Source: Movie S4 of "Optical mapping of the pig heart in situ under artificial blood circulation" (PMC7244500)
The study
The authors develop high-resolution optical mapping of electrical activity in the hearts of anaesthetised, open-chest pigs, using voltage-sensitive fluorescent dyes. Here a heart-lung bypass supplies the blood, and contraction is suppressed with blebbistatin.

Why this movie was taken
It is one of a series at different pacing periods (500 to 200 ms); here the heart is stimulated every 300 ms. The dye is di-4-ANBDQBS, whose fluorescence changes with membrane voltage. Left, green: signal with 532 nm excitation, emission about 640 nm. Middle, red: signal with 660 nm excitation, emission 720 nm. Right, blue: ratio of the two, a calculation commonly used to reduce motion artefacts. Green light penetrates heart muscle less deeply than red. Colours are display colours; the legend gives no intensity scale. The view is the anterior surface, including right and left ventricles and the sulcus between them, not labelled in the frames. The pacing site is not stated for this movie. Frames are 2 ms apart, with a printed clock from 2 to 600 ms. Scale bar 10 mm.

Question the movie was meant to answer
How does electrical excitation spread over the heart surface at this pacing period, and how do the three signals compare?

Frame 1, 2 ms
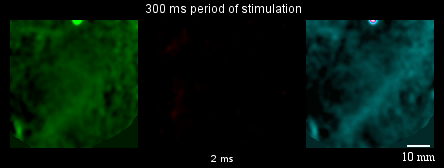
The ventricular wall is a sheet of myocytes coupled end to end and side to side by gap junctions. When one cell fires, current flows into its neighbours, sodium channels open, and the upstroke passes on as a wave, usually fastest along the fibres. Calcium current then holds the plateau until potassium currents repolarise the membrane. Di-4-ANBDQBS in the membranes reports this voltage, while blebbistatin blocks myosin so that the heart fires with little contraction, and bypass keeps it perfused. A stimulus every 300 ms leaves each cell limited time to recover, and the 600 ms record should span two cycles. The 532 nm signal should weight the outermost muscle, and the 660 nm signal should include deeper layers.

At 2 ms most of the surface is probably at or near rest: the 660 nm signal is almost absent apart from faint patches on one side, and no wavefront is evident. The 532 nm signal and the ratio are low and patchy, which may reflect uneven dye, vessels, fat or noise more than voltage. A diagonal band in the ratio could follow the sulcus between the ventricles, though nothing here confirms it. An intense spot at the edge of the field, absent at 660 nm, probably marks the time of the stimulus rather than excited muscle: a spot in the same place recurs at each pacing period in companion recordings at 400 and 500 ms, and rabbit work with this dye used an LED flash in view for that purpose (PMC4400155). It does not show where the electrode is.

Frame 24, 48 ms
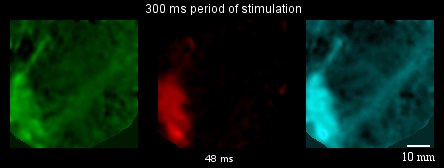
Excitation is spreading from a focus at the edge of the heart's lower corner, as each depolarised myocyte brings its neighbours to threshold. Muscle there starts to depolarise about 13 ms after the stimulus and reaches half amplitude near 22 ms. By 48 ms the patch is about 30 mm long and 15 mm wide, and cells behind the front stay depolarised, as expected early in the plateau. The front advances at roughly 0.5 m/s along the heart's edge but about half that inward. Faster conduction along fibres probably explains this, though spread from deeper muscle could contribute. The short delay suggests that the pacing site is close to this corner, perhaps just outside the view.

A bright arc already hugs the corner at 2 ms at 532 nm and in the ratio, but it has no 660 nm counterpart and is there at the time of the stimulus, so baseline or motion is likelier than an early wavefront. The spot at the upper edge goes out after a few milliseconds without launching a wave, as a stimulus marker would. In the corner the 532 nm upstroke leads the 660 nm one by about 2 ms, which would fit surface-first activation. All three signals then agree on the patch, while the diagonal band stays put, suggesting anatomy. Most of the surface is still unexcited.

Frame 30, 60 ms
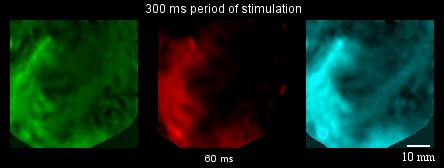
Excitation now reaches the surface in places the advancing front does not explain. From about 52 ms a second zone depolarises along the lower margin, across the presumed sulcus from the first patch; at 58 ms roughly 10 mm of dimmer muscle still separates them in the ratio. Meanwhile the first front keeps advancing inward, some 4 to 8 mm between 48 and 60 ms. Muscle around the upper streak fires within a few milliseconds of 55 ms along some 15 mm. Muscle beside the streak fires about 5 ms before the muscle lying between it and the first front, the reverse of what simple surface spread would give. A small tongue also runs ahead of the front.

At the upper streak this pattern suggests breakthrough from activity deeper in the wall, perhaps carried by the Purkinje network, whose cells in healthy pigs lie mostly in the mid-wall and beneath the endocardium (PMC6370232). The lower zone fires first at the very margin of the view and spreads inward at about 1 m/s, so it could as well be a wave entering from outside. It seems to show first at 660 nm, but the upstrokes of all three signals there coincide within about a millisecond, so that lead comes from the display. My account of spread from a single focus therefore looks incomplete.

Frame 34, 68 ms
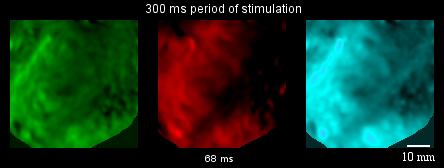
Excitation now reaches most of the ventricle on the first patch's side of the presumed sulcus almost at once, too fast for cell-to-cell spread along the surface. At 660 nm the edge of activity in the upper half shifts roughly 14 mm in 8 ms, about 1.7 m/s, against the 0.5 m/s or less of the earlier front. The muscle mostly brightens in place rather than behind a sharp edge, which supports breakthrough from below, perhaps fed by Purkinje fibres, and weakens single-focus surface spread as the main explanation here.

A central island stays dimmer in the ratio and fills only gradually, while the 660 nm signal seems to have invaded much of it. The steepest part of the upstroke in its core comes at 73 to 74 ms in all three signals, so that lead is mostly a matter of display. Nearer the sulcus in the upper muscle, the 660 nm upstroke does precede the 532 nm one, by about 2 to 6 ms, which would fit deeper muscle firing before the surface layer. The lower zone strengthens and widens toward the first patch. A diagonal strip near the presumed sulcus and most of the muscle beyond it remain weak at 660 nm, so they are activated later or covered by fat or vessels.

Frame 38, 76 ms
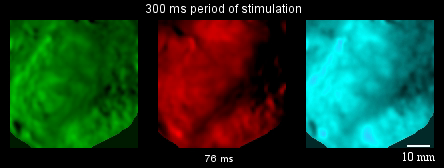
The ventricle on the first patch's side of the presumed sulcus is completing its activation. The central island, the last dim muscle there in the ratio, fills by patchy brightening, and by 76 ms its dark core is gone; this muscle was late, not inexcitable. A single myocyte's upstroke lasts only a millisecond or two, yet the optical upstroke in the island takes nearly 20 ms. Each point probably sums layers that fire in succession and neighbours reached through scattered light; in rabbit hearts this dye gives upstrokes of 10 to 14 ms for the same reasons (PMC4400155). The slow rise alone therefore cannot show which way activity crosses the wall.

At 660 nm the upper muscle strengthens and its edge shifts only about 5 to 8 mm toward the unexcited side, below the earlier speed, so spread may be slowing towards ordinary conduction. Across the sulcus, the lower zone extends along the margin, with scattered patches appearing ahead of it. A diagonal strip still separates the two territories, and muscle beyond its upper part stays weak, especially at 660 nm. Late activation, or fat and vessels over the sulcus, could explain either. Early-activated muscle stays bright, as expected on the plateau.

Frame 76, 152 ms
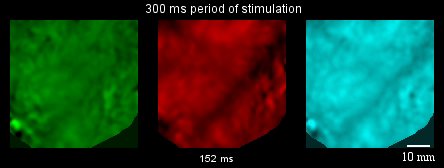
Excitation now covers the last resting muscle, and the visible surface settles into the plateau. Beyond the upper sulcus the ratio rises from both flanks, leaving a dark pocket near the edge at 88 ms that largely fills by about 102 ms. Fronts meeting there would die out, since the muscle behind each is refractory. This muscle was therefore mainly late, whereas the diagonal strip stays dim, most clearly at 660 nm, favouring fat, vessels or weak dye signal over the sulcus.

Activating the whole view takes roughly 100 ms, a third of the cycle. From about 114 ms the pattern holds while the signals slowly decline, as expected when calcium current wanes and potassium currents grow. By 152 ms the earliest-activated corner has dimmed at 660 nm, possibly because repolarisation is starting there first. The paired bright and dark spots there at 532 nm and in the ratio could be residual motion, so this remains tentative.

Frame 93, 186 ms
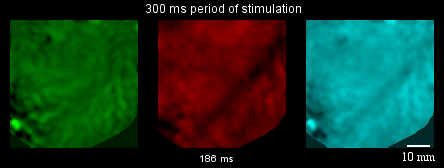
Repolarisation is beginning, clearest in the ratio in the muscle that fired first. Near the original corner the ratio darkens from about 170 ms, and by 186 ms the dark area reaches some 15 mm along the edge, with matching loss at 532 and 660 nm. This agreement strengthens my tentative reading at 152 ms, although the persistent bright spot and its dark neighbour still look like motion or an electrode artefact. The lower margin across the presumed sulcus has also lost about half its 660 nm signal, although it fired some 36 ms after the corner, so firing order alone does not set recovery.

Unlike the upstroke, repolarisation has no sharp front. Each myocyte probably repolarises on its own timing as potassium currents outweigh the waning calcium current, while gap junctions smooth differences between neighbours. Elsewhere the 660 nm signal and ratio fade gradually, so most muscle is still depolarised. Beyond the upper sulcus, the last-activated muscle now holds a relatively strong ratio, consistent with later recovery. The 532 nm decline looks less clear because its range is smaller and streaks sharpen, perhaps from residual motion; as a share of its own upstroke it has fallen at least as far.

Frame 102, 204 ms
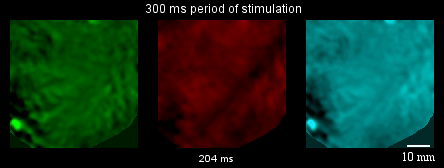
Repolarisation is now spreading quickly: between 186 and 204 ms the share of the surface still above half of its own 660 nm amplitude falls from about 95% to about 60%. In the ratio the dark zone near the original corner deepens and reaches about 25 mm along the edge and 10 mm inward, and the lower margin across the presumed sulcus has lost most of its 660 nm signal too. The change is graded, as expected if neighbouring myocytes recover in sequence as potassium currents dominate, not by a triggered wave. A mottled zone also darkens in the upper corner, most clearly at 532 nm and in the ratio. Its 660 nm signal is about halfway down, so recovery is starting in more than one place, although the mottling suggests motion as well.

The ratio stays highest beyond the upper sulcus, where activation was late. The diagonal strip loses contrast in the ratio but is still distinct at 660 nm, which fits weak signal over the sulcus or slightly later recovery there. The corner spot persists at 532 nm and in the ratio without a 660 nm counterpart, favouring an artefact that the ratio does not remove.

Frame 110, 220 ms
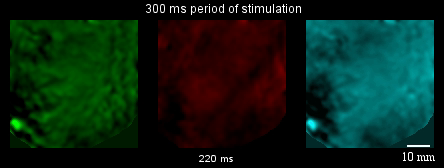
Repolarisation is now well advanced in several regions, and its order partly repeats that of activation. In the ratio, recovery deepens near the original corner. New dark zones, each some 10 to 15 mm across, appear in the upper muscle beside the mottled corner and along the lower margin across the presumed sulcus. The lower zone fired about 150 ms before, some 36 ms after the corner, yet recovers within a few milliseconds of it at 660 nm, so its action potentials are shorter. The late-filling central muscle and the far side beyond the sulcus hold more signal, so activation time sets much of the recovery order, but not all of it.

The 660 nm signal fades over most of the surface within 16 ms, as expected when the inward rectifier adds to the delayed potassium currents. The 532 nm signal changes by a smaller amount only because its whole range is smaller. As a share of its own upstroke it has fallen further than the 660 nm signal, so nothing here points to later recovery of the surface layer; drift or motion could make its decline look early. The diagonal strip now stands out less at 660 nm, mainly because its flanks are fading.

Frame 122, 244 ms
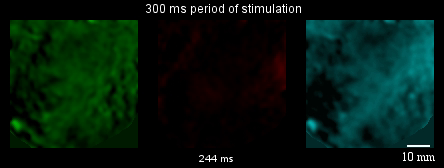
Repolarisation now covers most of the visible ventricle. The 660 nm signal collapses within 24 ms, as expected in late repolarisation, when the inward rectifier pulls membranes back toward rest. It persists mainly at the far edge beyond the upper sulcus, where activation finished last, with a faint remnant in the late-filling centre. That strengthens activation time as a major influence on recovery order. The far edge fired around 90 to 100 ms, so its action potentials last at least about 145 ms.

In the ratio, the recovered zone in the upper muscle widens to about 20 mm and the original corner empties further, leaving a diagonal band of signal toward the far side. This band overlies the strip that was dim at 660 nm. The 532 nm signal still looks bright, but it too has returned almost to its resting level, so the band probably reflects baseline more than sustained depolarisation. The early-firing corner is probably regaining sodium-channel availability before the next stimulus.

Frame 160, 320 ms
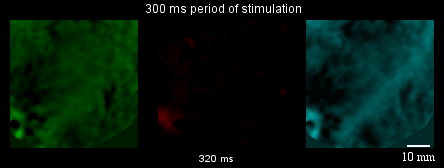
The ventricle completes its recovery, rests briefly, then begins the next paced beat from the same corner. At 660 nm the far edge beyond the upper sulcus is the last to repolarise: it is still faint at 256 ms and dark by 270 ms, so its action potentials last roughly 160 to 175 ms. Around 282 ms almost no 660 nm signal remains, as expected with most membranes at rest and sodium channels again available.

The upper-edge spot flashes again from 294 to 306 ms, one pacing period after its first appearance, so it marks the stimulus. Faint 660 nm patches return at 308 ms, and by 320 ms muscle about 8 to 10 mm across is depolarised at the original corner, with a partial ring at 532 nm and in the ratio. The corner thus starts to fire about 15 ms after each stimulus in both beats and follows pacing one-to-one.

The diagonal band in the ratio persists through rest and is therefore baseline, not sustained depolarisation. The upper corner brightens between 270 and 294 ms without any 660 nm signal, suggesting motion, which must also have contributed to its mottled darkening near 204 ms.

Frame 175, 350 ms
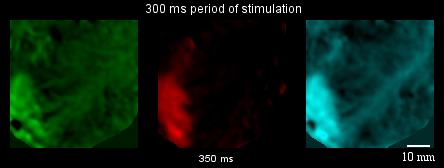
The second beat is retracing the first, so this muscle regains enough sodium-channel availability within each 300 ms cycle to conduct reproducibly. Between 320 and 350 ms the depolarised patch at the original corner grows to about 30 mm by 15 mm, nearly matching the first beat at 48 ms. The front again advances at roughly 0.5 m/s along the edge and about half that inward, consistent with directional coupling between myocytes. No alternation in this early spread is evident, but both beats follow the same interval, so equal speeds suggest steady pacing rather than full recovery.

By 346 to 350 ms, 660 nm signal strengthens in the upper streak ahead of the 532 nm and ratio patch. This is a slow climb that begins soon after the stimulus, without an upstroke, and 532 nm drifts upward there too, so slight motion of the streak is a likelier cause than deeper muscle firing first. A small dark hole persists in the ratio and at 532 nm while 660 nm shows activity there, favouring a local optical artefact over inexcitable muscle.

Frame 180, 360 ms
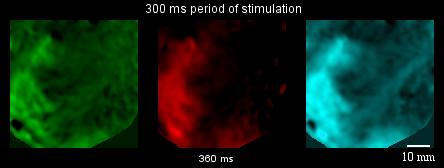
The ventricle repeats the same early breakthroughs in its second beat, so these follow fixed pathways rather than chance. While the corner front advances several millimetres inward, the upper streak depolarises and joins the first patch, and a small tongue appears ahead of the front from about 354 ms. The lower zone across the presumed sulcus becomes clear at 660 nm around 354 ms, but the upstrokes of all three signals there coincide within about a millisecond. Dimmer muscle still separates it from the first patch at 360 ms. The match to 52 to 60 ms is within a few milliseconds, which argues against an independent ectopic focus and against motion as the cause.

Repetition cannot settle the route. The lower zone lies about 30 mm from the corner and fires some 36 ms after the corner's upstroke, roughly 0.8 m/s. That is faster than the visible front but within reach of ordinary muscle along a favourable hidden path. Purkinje involvement therefore remains possible but unproven. Because the zone again starts at the margin of the view, a wave entering from outside is just as likely. The central island stays unexcited in the ratio.

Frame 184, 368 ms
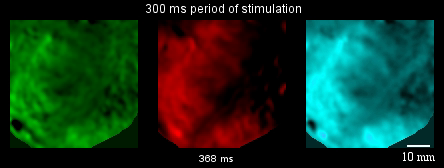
The second beat again takes over the upper muscle on the first patch's side of the presumed sulcus nearly at once. At 660 nm the active edge there shifts roughly 13 to 14 mm in 8 ms, about as in the first beat, so the rapid phase is reproducible. That speed does not by itself require Purkinje conduction: a front rising through ordinary myocardium almost parallel to the surface would reach many points nearly together. Purkinje fibres could still deliver excitation to the deeper layers.

The late central island shows this in the ratio. Its upper half brightens in place and the first patch's sharp border softens, shrinking the dark area from about 20 mm to an 8 mm core. The 660 nm signal seems to cover much of it already, but upstrokes in the core coincide within about a millisecond in all three signals, so no order of depth can be read there. In the upper muscle toward the sulcus, the 660 nm upstroke again leads the 532 nm one by about 2 to 5 ms, which would fit deeper muscle firing first. The lower zone strengthens along the margin, while muscle beyond the upper sulcus remains mostly unexcited.

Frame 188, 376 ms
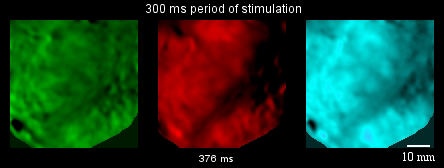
The second beat is finishing activation of the ventricle on the first patch's side of the presumed sulcus. In the ratio, the central island's remaining dark core brightens in place and is nearly gone by 376 ms, as at 76 ms, so this muscle is late on every recorded beat but recovers enough to fire each time. The gradual rise again fits layers depolarising in succession.

The rapid phase is ending. At 660 nm the upper edge of activity advances only about 5 mm in 8 ms, roughly 0.6 m/s, a speed ordinary myocyte-to-myocyte conduction can explain. The lower zone extends along the margin and inward at a similar pace, with patches igniting ahead of it.

The diagonal band, relatively bright in the resting ratio, now looks dim between two brightening flanks. Its small response fits fat or vessels masking active muscle over the sulcus, although late activation remains possible. Muscle beyond the upper sulcus is still mostly unexcited.

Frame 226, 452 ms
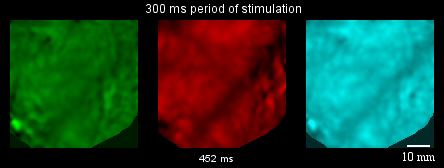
The second beat completes activation and enters its plateau on the first beat's schedule. Muscle beyond the upper sulcus depolarises from both flanks: at 388 ms the ratio still shows a dark pocket at the far edge, mostly filled by 402 ms, about 300 ms after the same stage before. Even the last muscle to fire thus recovers enough to conduct without obvious added delay.

From about 426 ms the ratio declines broadly without a moving edge, as expected while calcium current wanes and potassium currents grow. By 452 ms the original corner has dimmed at 660 nm, as at 152 ms, supporting early recovery there. The diagonal strip stays dim after both flanks have fired, favouring masking over late activation.

The dark hole near that corner gives way to a bright spot between 426 and 452 ms at 532 nm and in the ratio, without a 660 nm counterpart. A thin oblique line also comes and goes in the upper muscle, mainly at 532 nm. Both probably reflect slight motion, the line perhaps of a blood vessel, since haemoglobin absorbs green light strongly.

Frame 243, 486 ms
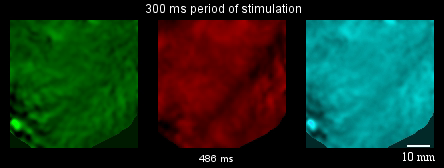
The second beat is starting to repolarise, clearest in the ratio in the muscle that fired first and on the first beat's timetable. At the original corner the ratio darkens progressively from about 464 ms. By 486 ms the loss, interrupted by the bright spot, reaches some 20 mm along the edge and 8 mm inward, with matching dimming at 532 and 660 nm. This is close to the state at 186 ms, so early recovery here is reproducible, about 165 ms after this corner's upstroke.

Elsewhere the 660 nm signal fades without a front, as expected when potassium currents slowly outweigh calcium current. The lower margin is again nearly halfway down at 660 nm, while the last-activated muscle beyond the upper sulcus keeps a stronger ratio. The diagonal strip nearly blends into the ratio as its flanks decline, yet stays dark at 660 nm, again favouring masking.

Fine oblique streaks sharpen at 532 nm and leak into the ratio, as near 186 ms. Their recurrence suggests beat-locked motion, perhaps residual contraction that blebbistatin does not fully suppress, which the ratio only partly cancels.

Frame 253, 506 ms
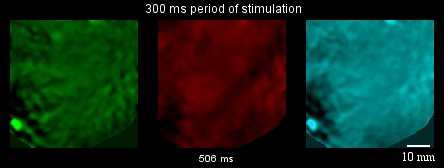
Repolarisation now sweeps the ventricle: the share of the surface above half of its own 660 nm amplitude falls from about 95% at 486 ms to roughly 60% at 506 ms. In the ratio the recovered zone at the original corner deepens and reaches about 25 mm along the edge and 10 mm inward, nearly the same as at 204 ms. Its margin stays graded and the 660 nm signal darkens there too, so this is mainly electrical recovery, although the bright spot and fine streaks show that motion still contaminates 532 nm and the ratio.

Across much of the rest, the 660 nm signal fades almost together over 20 ms, probably as delayed potassium currents outweigh calcium current. The lower margin has lost most of its 660 nm signal, and muscle in the upper corner darkens with mottling at 532 nm and in the ratio. Because 660 nm is also about halfway down there, real recovery is under way beneath the motion.

In the first beat, action potentials lasted about 180 ms at the corner, 160 ms at the far edge and 150 ms along the lower margin. Recovery order thus follows activation order only in part, and shorter action potentials in later muscle narrow the spread of recovery.

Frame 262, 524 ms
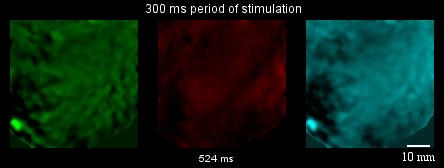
Repolarisation now proceeds in several separate territories, so no single outward spread from the corner describes it. In the ratio, the recovered zone at the original corner deepens, while a broad area of upper muscle, some 15 to 20 mm across, darkens in place from about 512 ms. A brighter band still separates the two, so one recovery front is not simply sweeping across. The upper muscle fired almost together at 360 to 368 ms, and similar action potential durations within it would make it recover almost together.

The lower margin across the presumed sulcus also darkens in patches, at 660 nm as well, roughly 160 ms after it became active. It recovers within a few milliseconds of the corner although it fired some 36 ms later, so its action potentials are again shorter. The 660 nm signal fades everywhere but lasts best in the late-filling centre and at the far side, much as near 220 ms. The 532 nm signal looks as if it declines less, but its whole range is smaller; as a share of its own upstroke it has fallen at least as far, so there is no sign of later recovery at the surface.

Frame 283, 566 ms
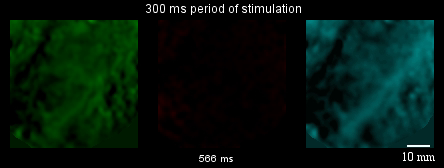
The ventricle completes its second repolarisation in the order of the first, so no obvious beat-to-beat alternation in action potential duration appears across these two beats. The 660 nm signal collapses over most muscle by about 546 ms, as expected when the inward rectifier speeds the return to rest. The late-filling centre keeps a trace until then. The far edge beyond the upper sulcus is last, faint at 558 ms and essentially dark by 566 ms, roughly 160 to 175 ms after it fired. That muscle thus has some 125 to 140 ms for sodium channels to recover before its next activation; the corner, with longer action potentials, has nearer 120 ms.

As its flanks recover, the diagonal band re-emerges in the ratio, again as baseline. The corner spot shrinks to a faint remnant and a dark oblique line forms in the upper muscle. Both fit slight relaxation shifting the tissue. Faint 660 nm mottling near the corner precedes the next expected beat, so it is probably noise or motion.

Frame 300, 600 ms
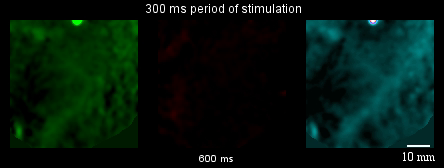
The ventricle sits in electrical rest between paced beats, with inward rectifier current probably holding most myocytes near resting potential while their sodium channels recover. The 660 nm signal stays nearly dark, and its faint mottling on the early-firing side fluctuates without forming a front. No wave crosses the surface.

The dark oblique line in the upper muscle is clearest around 572 to 588 ms, then narrows and largely fills by 600 ms, with neighbouring vessel-like branches blurring too. This fits slight diastolic movement of tissue and vessels, weakly affecting 660 nm as well. The corner spot brightens again after its minimum and persists through rest. By 600 ms it elongates to about 4 mm along the edge, but without 660 nm support, and at the very moment of the next stimulus, motion is likelier than a third beat.

The upper-edge spot returns from 594 ms, again absent at 660 nm. It has now appeared around 0, 300 and 600 ms, exactly the pacing period, so it marks each stimulus and announces the third one just as the record ends.

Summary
The ventricular wall conducts because gap junctions let each firing myocyte bring its neighbours to threshold. Calcium current then sustains the plateau until potassium currents repolarise the cell. Di-4-ANBDQBS reports two nearly identical beats here, one per 300 ms stimulus; a spot at the upper edge of the field marks the stimuli around 0, 300 and 600 ms. Excitation first appears at one lower corner about 13 ms after the stimulus and forms a patch about 30 mm long by 48 ms, moving at roughly 0.5 m/s along the edge. From 52 ms separate zones fire, and by 60 to 68 ms much of the upper muscle on that side depolarises almost together. A central island fills by 76 ms, and muscle beyond the presumed sulcus by about 102 ms. After a plateau, recovery becomes clear near the original corner at about 170 ms, sweeps most of the surface between 190 and 220 ms, and ends at the far edge near 270 ms. The corner is active again by 320 ms, and the sequence repeats with matching stages at 350, 368, 402, 464 and 566 ms. The surface is mostly at rest by 600 ms.

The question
The movie answers partly. Excitation spreads first from the corner (2 to 48 ms), then by additional surface activations (52 to 76 ms), and reaches the whole view in roughly 100 ms; the 320 to 402 ms frames confirm one-to-one capture. Companion recordings at 400 and 500 ms show a similar sequence, but the far edge fires about 10 to 15 ms sooner after the stimulus and action potentials last longer, so the 300 ms period both slows conduction and shortens recovery. The pacing site is probably near the corner but is not shown, nor is the path through the wall. All three signals agree on the broad sequence. The 660 nm signal shows the plateau and recovery with most contrast (152, 244, 452 and 546 ms). The 532 nm signal has a smaller range and more streaks, but as a share of its own upstroke it falls as far as the others, somewhat earlier. The ratio has the clearest fronts but keeps a resting diagonal band and corner spots. Display scaling prevents firm comparison of amplitudes.

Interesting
First, separate zones activate at nearly the same times in both beats (52 to 68 and 354 to 368 ms). Muscle beside the upper streak fires before the muscle between it and the corner front, which favours breakthrough from below, perhaps fed by Purkinje fibres. The lower zone starts at the margin of the view and may be a wave entering from outside. I am confident of the repetition, not the route. Plunge-needle electrodes, and Purkinje ablation at the same pacing site, could separate these.

Second, recovery follows activation only in part. Action potentials last about 180 ms at the corner, 160 ms at the far edge and 150 ms along the lower margin, so recovery is spread over less time than activation. Pig wedges also showed shorter action potentials in later muscle, though the link was weak (PMC3792354). I am moderately sure, since motion affects the signals. Unscaled traces and monophasic action potential recordings at several pacing periods could test it.

Third, the order of the two depths seems to change across the surface. In both beats the 532 nm upstroke leads by about 2 ms at the corner, while the 660 nm upstroke leads by 2 to 6 ms in the upper muscle toward the sulcus; in the core of the central island they coincide. This would fit surface-first firing near the pacing site and deep-first firing farther away. I am unsure, because the leads are only one to three frames and motion affects 532 nm. Raw traces, with epicardial pacing inside the upper muscle to reverse the order, would test it.

